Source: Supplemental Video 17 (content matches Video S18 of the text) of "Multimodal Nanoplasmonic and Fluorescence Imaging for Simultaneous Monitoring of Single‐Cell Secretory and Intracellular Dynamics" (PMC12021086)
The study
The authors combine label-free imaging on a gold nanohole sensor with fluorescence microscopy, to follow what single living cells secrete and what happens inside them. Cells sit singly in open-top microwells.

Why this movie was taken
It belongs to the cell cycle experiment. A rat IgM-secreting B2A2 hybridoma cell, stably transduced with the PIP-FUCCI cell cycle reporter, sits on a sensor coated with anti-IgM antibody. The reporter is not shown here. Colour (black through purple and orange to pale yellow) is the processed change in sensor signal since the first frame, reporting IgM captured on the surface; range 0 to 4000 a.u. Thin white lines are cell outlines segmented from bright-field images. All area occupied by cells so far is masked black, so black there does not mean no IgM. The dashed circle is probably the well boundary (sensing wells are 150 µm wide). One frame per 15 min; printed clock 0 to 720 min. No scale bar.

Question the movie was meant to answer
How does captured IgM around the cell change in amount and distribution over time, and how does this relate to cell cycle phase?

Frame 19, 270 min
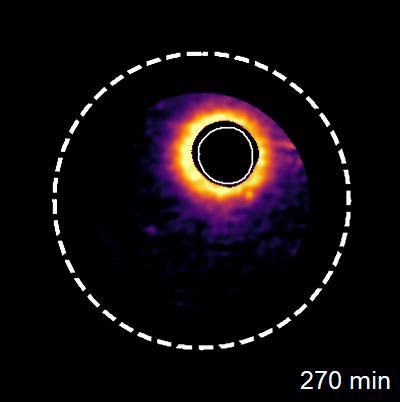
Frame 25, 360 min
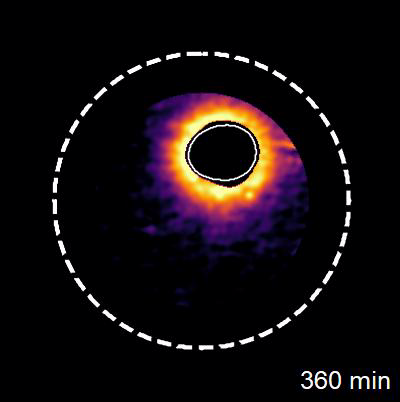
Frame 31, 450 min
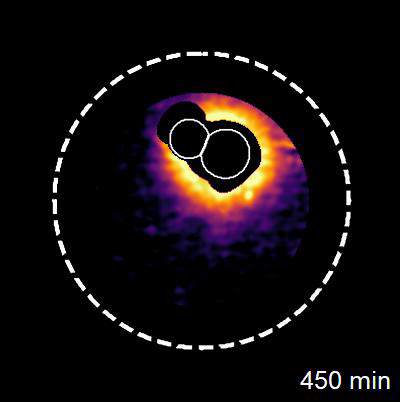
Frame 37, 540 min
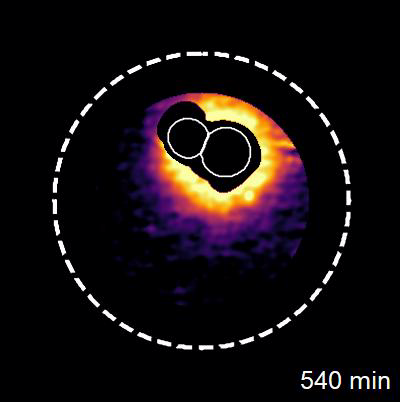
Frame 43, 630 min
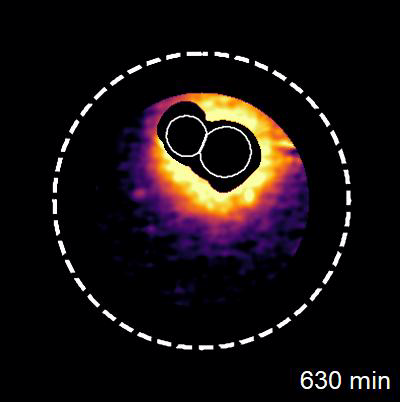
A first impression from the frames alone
Possible transient three-way division in which two lobes re-fuse into the larger daughter. At 420 min the cell is outlined as three lobes of comparable size, not two lobes joined by a thin bridge. By 450 min there are two rounded daughters, and the larger one lies where the middle and far lobes were. From the earlier notes, the smaller daughter covers about 60% of the larger one's area. Two spheres with volumes in the ratio 1:2 would have projected areas in a ratio of about 0.63, so one third against two thirds of the mother would fit. Hybridomas are fused cells with abnormal chromosome numbers, and extra centrosomes with failed tripolar cytokinesis are plausible. This would link the three lobes, the mitosis of over an hour and the lasting inequality. The linear arrangement also fits an ordinary bipolar division with a swollen midzone or large bleb, so this is a hypothesis.

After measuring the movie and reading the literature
Three-lobed shape mid-division, then two unequal daughters
While dividing, one antibody-making cell looked for a single frame like three beads in a row, then became two unequal daughters in which only one round nucleus each could be made out, so a brief shape instability in an ordinary two-way division is more likely, though not proven, than a failed three-way division.

Untested first. No DNA dye, spindle marker or fast imaging exists for this cell, and its PIP movie appears not to be supplied. The number of poles and the content of the middle lobe cannot be checked. Everything below rests on one division of one cell.

What is seen. At 420 min the dividing hybridoma is three-lobed: bright-field shows three textured bodies in line, plus a small separate body at one tip. Outlines are 1081, 938 and 1562 px. It lasts one frame of 49: a single disc 15 min earlier, two touching daughters 15 min later. Their sphere-equivalent volumes stay at about 1:2 in 20 of 20 frames to 720 min. The observation stands.

What it means. The proposed story is a three-way division with two lobes re-fusing into the larger daughter. Size is for it: the NW lobe alone matches the small daughter. Position is against it, because the reader skipped 435 min. There the small daughter covers the middle lobe (59% of its area), the large one hardly does (6%), and the daughters meet near the middle/SE neck. The chain contracts, so position alone cannot decide.

The reader's own test was to count nuclei when Geminin returns. The larger daughter shows one region in 10 of 10 frames, the small one in 9 of 10, where a speck intrudes. Averaged, both are round (eccentricity 0.38 and 0.48; mother 0.31-0.45); simulated touching nuclei read 0.9 with two peaks. This speaks against a side-by-side binucleate daughter. A merged nucleus, or two stacked in depth, remains possible.

Geminin has collapsed alike in all three lobes by 420 min, so the cell is leaving mitosis, when polar blebbing is normal. Against my reading: the middle lobe is 26% of the area, much larger than a usual bleb; in bright-field it is not paler than the NW lobe; Geminin contrast levels out from about 345 min, suggesting a mitosis of perhaps 75 min, and multipolar mitoses are slow. I put a bipolar division with a swollen midzone or bulge and an off-centre furrow at about 65%, tripolar re-fusion at about 12%, the rest undecided. The mechanism is inference.

Other movies and print. The one other division opened, a CHO cell, has no three-lobe stage. The paper describes a standard division, and Figure 4f's 7 h row shows two rounded cells, not the three-lobed image stamped 420 min. Figures S11-S12 were read as captions only. Multi-daughter division with re-fusion is published for squeezed HeLa (PMC3382600), so even the bold reading would only add a cell type and an open well.

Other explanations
1. Tripolar division, two lobes re-fusing into the larger daughter: about 12%. For: NW lobe (1081 px, 28-30% of total) matches the small daughter (1067 px, 32% of volume), leaving middle + SE for the larger; lasting 1:2 volume ratio; Geminin nuclear contrast (95/5 percentile ratio) falls from 3.9 at 270 to 2.1 at 315-330 and levels at about 1.7 from 345 to 405 min, so mitosis of about 75 min is plausible. Against: single round nuclear region in the larger daughter; at 435 min the small daughter sits on the middle lobe; lobes in line, not a Y or triangle. A merged nucleus, or two stacked in depth, is not excluded.
2. Asymmetric bipolar division, middle lobe a bulge of the SE daughter: a version of the best explanation. For: size and wider neck (28 v 17 px). Against: position at 435 min.
3. Middle lobe belongs to the small daughter: also a version of the best explanation. For: overlap and junction at 435 min. Against: size (NW + middle would make the small cell the larger by area). The chain contracts, so position is weak.
4. Segmentation artefact or debris: under 5%. Bright-field shows three bodies; the small NW body is separate from them.
5. Dying cell: unlikely. SYTOX stays flat and both daughters re-accumulate Geminin. The paper says one daughter later died (after which analysis stops at 12 h), which fits an abnormal division or chance.

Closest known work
Nearest: PMC3382600 (opened by passages). HeLa squeezed to 3-7 µm divide into three or more daughters, some unequal, and some re-fuse before the next cycle. Same as the proposed idea; differs in confinement, cell type and clearly separate daughters. Left as new if the idea were true: a hybridoma in an open well, n = 1.
PMC2289843 (opened by passages): multipolar mitoses take substantially longer than bipolar ones, with near-random chromosome segregation. DNA was measured there, not here.
PMC8065111 (opened by passages): small polar blebs are normal in anaphase; pressure imbalance destabilises the furrow. Same kind as the best explanation; the bulge here is larger.
Not opened, search summaries only: PMC4891019, PMC6721694, PMC13325660, PMC5908127. No hybridoma case was found in two searches.

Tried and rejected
Counting chromatin masses in bright-field at 420 min: darkest smoothed values NW -40, middle -45 (near its edge), SE -61; the middle lobe is darker than NW, so this does not show it to be chromosome-free. Inferring DNA from nuclear area: ratio 0.66 (720 min) to 0.74 (averaged), but nuclear size follows cell size. Per-frame half-max areas of the small daughter are noisy (180-574 px) before 645 min. Summed Geminin, small/large 45,431/79,853 = 0.57 in display units, says nothing of ploidy. Automatic segmentation of the CHO outlines failed in most frames; judged by eye. Lobe ownership by overlap alone rejected because the chain contracts. The bright spot left of the NW lobe in the IgM map coincides with the small dark body in bright-field, so it is probably optical, not secretion.

